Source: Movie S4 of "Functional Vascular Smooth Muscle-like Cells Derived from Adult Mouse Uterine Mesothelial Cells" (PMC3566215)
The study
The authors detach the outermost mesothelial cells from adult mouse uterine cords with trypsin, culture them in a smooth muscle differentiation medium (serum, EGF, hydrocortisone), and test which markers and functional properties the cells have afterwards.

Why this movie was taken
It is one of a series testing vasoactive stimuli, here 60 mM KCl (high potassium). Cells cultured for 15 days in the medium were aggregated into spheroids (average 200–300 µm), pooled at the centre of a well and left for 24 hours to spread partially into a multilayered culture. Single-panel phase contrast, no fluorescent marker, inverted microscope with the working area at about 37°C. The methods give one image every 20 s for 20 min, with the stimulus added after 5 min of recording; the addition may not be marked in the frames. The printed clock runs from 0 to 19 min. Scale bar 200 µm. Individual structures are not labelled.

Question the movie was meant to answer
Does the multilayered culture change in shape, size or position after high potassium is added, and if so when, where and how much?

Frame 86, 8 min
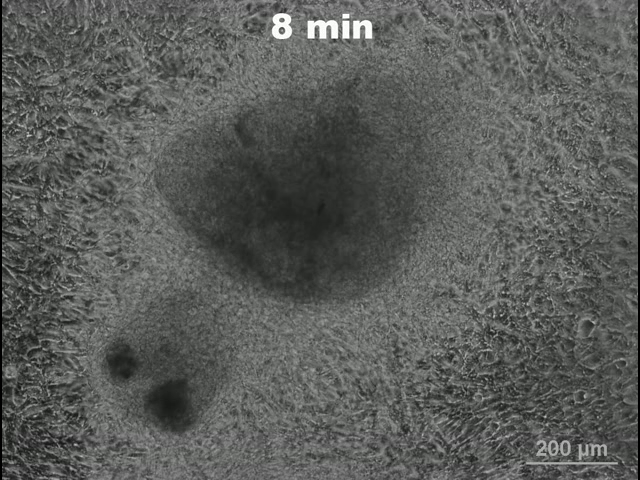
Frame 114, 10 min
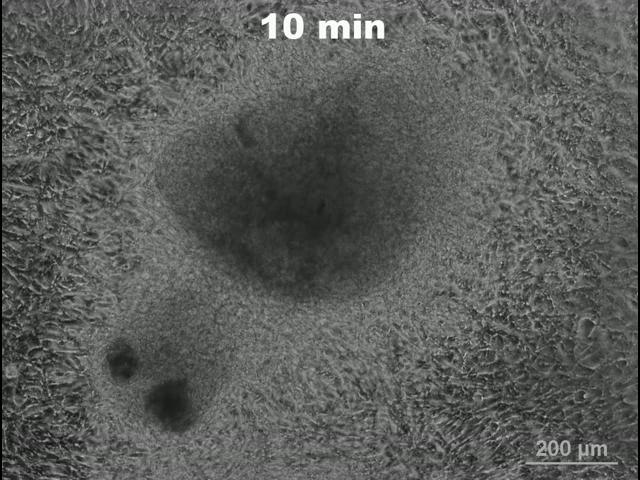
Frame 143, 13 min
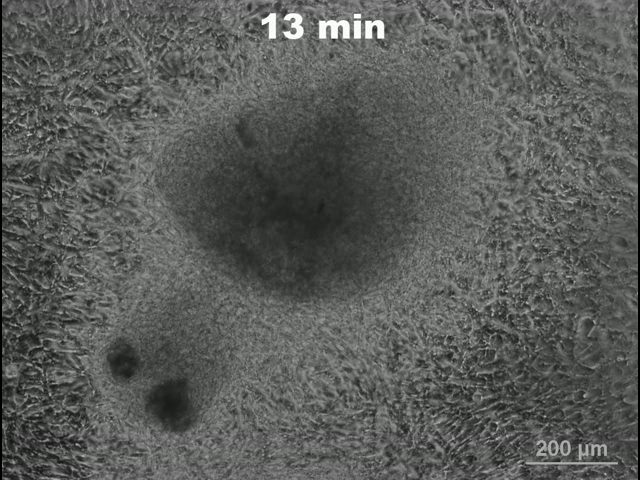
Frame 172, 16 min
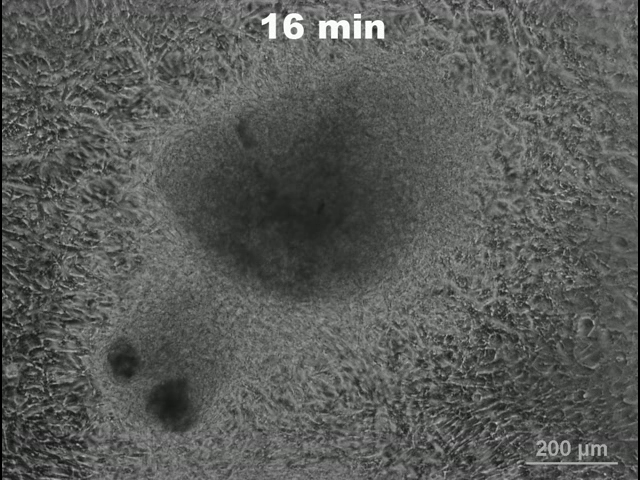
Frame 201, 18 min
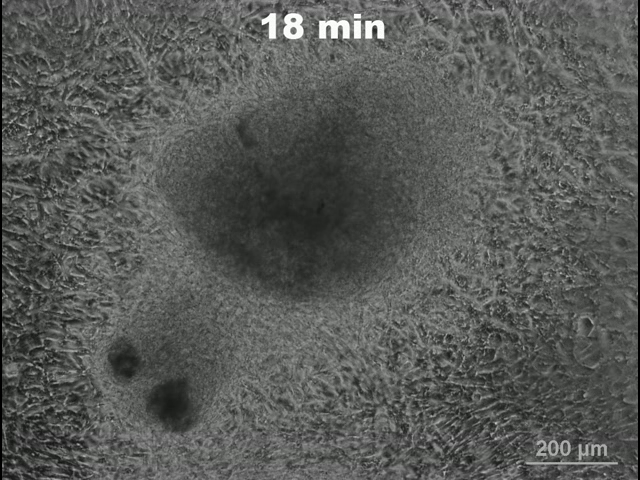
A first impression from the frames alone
The thick tissue shortens later than the thin sheet around it. The notes' measurements suggest two time courses. At 10 min the sheet has covered about 7 of its final 12 µm, but the smaller clump only about 2 of its final 7 µm. From 13 to 19 min the sheet gains about 2 µm on 10, while the fleck-to-patch distance shortens by a further 2 µm on 4 and the clump moves about 3 µm on 4. Potassium diffuses through a few hundred micrometres of tissue in tens of seconds to a few minutes, so slow penetration alone may not explain so long a lag. Possible causes are viscoelastic creep in the stacked cells, slower myosin activation in less spread cells, or thick tissue yielding passively to a pull that starts in the sheet. The study treats the culture as one contractile unit, so which layer drives the shortening is open. The displacements are small and come from few landmarks.

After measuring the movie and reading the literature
Thick tissue does not shorten late after potassium
In one culture given high potassium, tracking hundreds of patches shows that the large thick mound changes area somewhat earlier than most of the surrounding thin sheet and the small clump changes at about the same time as it, so the apparent delay of the thick tissue came from the few landmarks that were compared.

What could not be tested comes first: there is one KCl movie, no depth imaging, no calcium by layer and no media-alone movie. So this report is about timing in one culture, not about cause.

When these muscle-like cultures are given high potassium, do the thick mounds shorten later than the thin sheet around them? The first reader thought so from a few landmarks. Their displacements are roughly right. The left-to-right sheet span shortens about 14 µm and is half done at 10 min, whereas the small dark body in the clump has moved only 2.1 of 6.3 µm.

The comparison is uneven. The span measures two edges approaching across the large mound, while the clump value is one-sided. Thin sheet beside the clump is just as late, with 32-41% of its motion done at 10 min. The dark bodies also moved apart by about 1 µm when KCl was added, as the image brightened, and had to recover this before showing net approach. That the jump is optical or lifting is inferred. These bodies do approach late, so a lag confined to a raised layer is not excluded.

I tracked 522 patches through 63 distinct images and computed local area change, which ignores drift. Only 10, 1 and 1 of 84 mound nodes, using three reference images, were later than the thin-sheet median; for the clump it was 18-23 of 43, a tie. Dropping the disturbed interval around addition gives 5-16 of 84 and 19-20 of 43. An artificial clump lag of the claimed size, written into the images, was recovered, and none appeared when none was written in. The reader's refutation condition is met for a thick-tissue delay.

The simple opposite, thick tissue always first, does not hold either. The top-left sheet is as early as the mound, the top-to-bottom span is early, and the clump only ties.

The map argues against a pull that starts in the sheet: of 240 thin nodes, 126-136 stretch and 15-17 contract. Contracting patches beside stretched sheet recur in three of three contracting movies; Ang II and blocked ET-1 show almost no strain. Vasopressin and oxytocin show no lag. In ET-1 the mound interior lags its rims, but its centre appears to expand, so doming may explain it.

The paper scores contraction by plus and minus signs; I found no time course or regional analysis. Attached smooth-muscle spheroids are known to contract to KCl towards an anchor area within minutes. Whether the stretched sheet is inactive or overpowered is untested. The proposed delay is best regarded as a landmark artefact.

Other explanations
1. True late shortening in thick tissue (creep, slow myosin), about 5% here. For: dark bodies and fleck-patch; in S1 the whole-mound fraction at 10 min is 0.16 [0.09,0.21] against rims 0.36 and 0.45. Against: node counts and injected-lag test; S2 and S3, dark v bright contracting zones 1.07 v 1.02 and 0.65 v 0.61 at 10 min. In S1 the mound centre is net extending (+2.3%), so doming could imitate a lag.
2. Upper layers (dark bodies) truly lag the focal plane, about 10%. For: their own separation curve. Against: not seen in the surrounding clump texture; their depth was not imaged.
3. Thick tissue yields passively to a pull from the sheet, under 5%. Against: bottom and lower-right sheet gains area while mound and clump lose it from the first usable images. For: top-left thin sheet contracts (-1.3 to -1.5%) and does so early.
4. Whole-frame drift alone, about 5%. About 0.7-1 µm in 5 min before KCl; biases one-sided displacement, not strain.
5. Addition of liquid causes all motion, under 3%. Against: rms final strain 0.4% (S5) and 0.3% (S6) against 3.5-5.4% in S1-S3.

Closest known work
Nearest: PMC9818396 (opened). Aortic VSMC spheroids attached to collagen gel contract to 60 mM KCl in phase-contrast time-lapse; responses within 5 min, structures move towards an anchor area, solvent does nothing. Same: KCl, partly spread spheroids, convergence. Differs: soft collagen, primary VSMC, whole-spheroid area; no thick-versus-thin timing in the passages read. Left as new: only the descriptive strain map (contracting mounds, stretched sheet) in this culture type.
PMC3566215 (source, opened): same movies, scored by symbols.
PMC11285874 (opened): aggregates with a spread monolayer, inward flow and negative bulk strain; spontaneous, over hours, no agonist.
PMC9299844 (abstract only): multiphasic contraction of cardiomyocyte monolayers on rigid surfaces.
Six literature searches found no paper comparing thick and thin timing after KCl.

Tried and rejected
Single reference: repeated with pre, mid and final references. Step at addition: recomputed from 6.7 min. Dark bodies dominating the clump: masked. 'Thick tissue leads everywhere': rejected, because the clump ties with the sheet and top-left sheet is early. Interval 5-6 min inside the mound: unusable, the caption overlay gives false 10-µm jumps. Duplicate frames reduced to 63 distinct images. First tracking of the other movies gave no output, redone with 25 time points. Left sheet strain too small for a half-time. S7 and S8 not opened (limit of five).

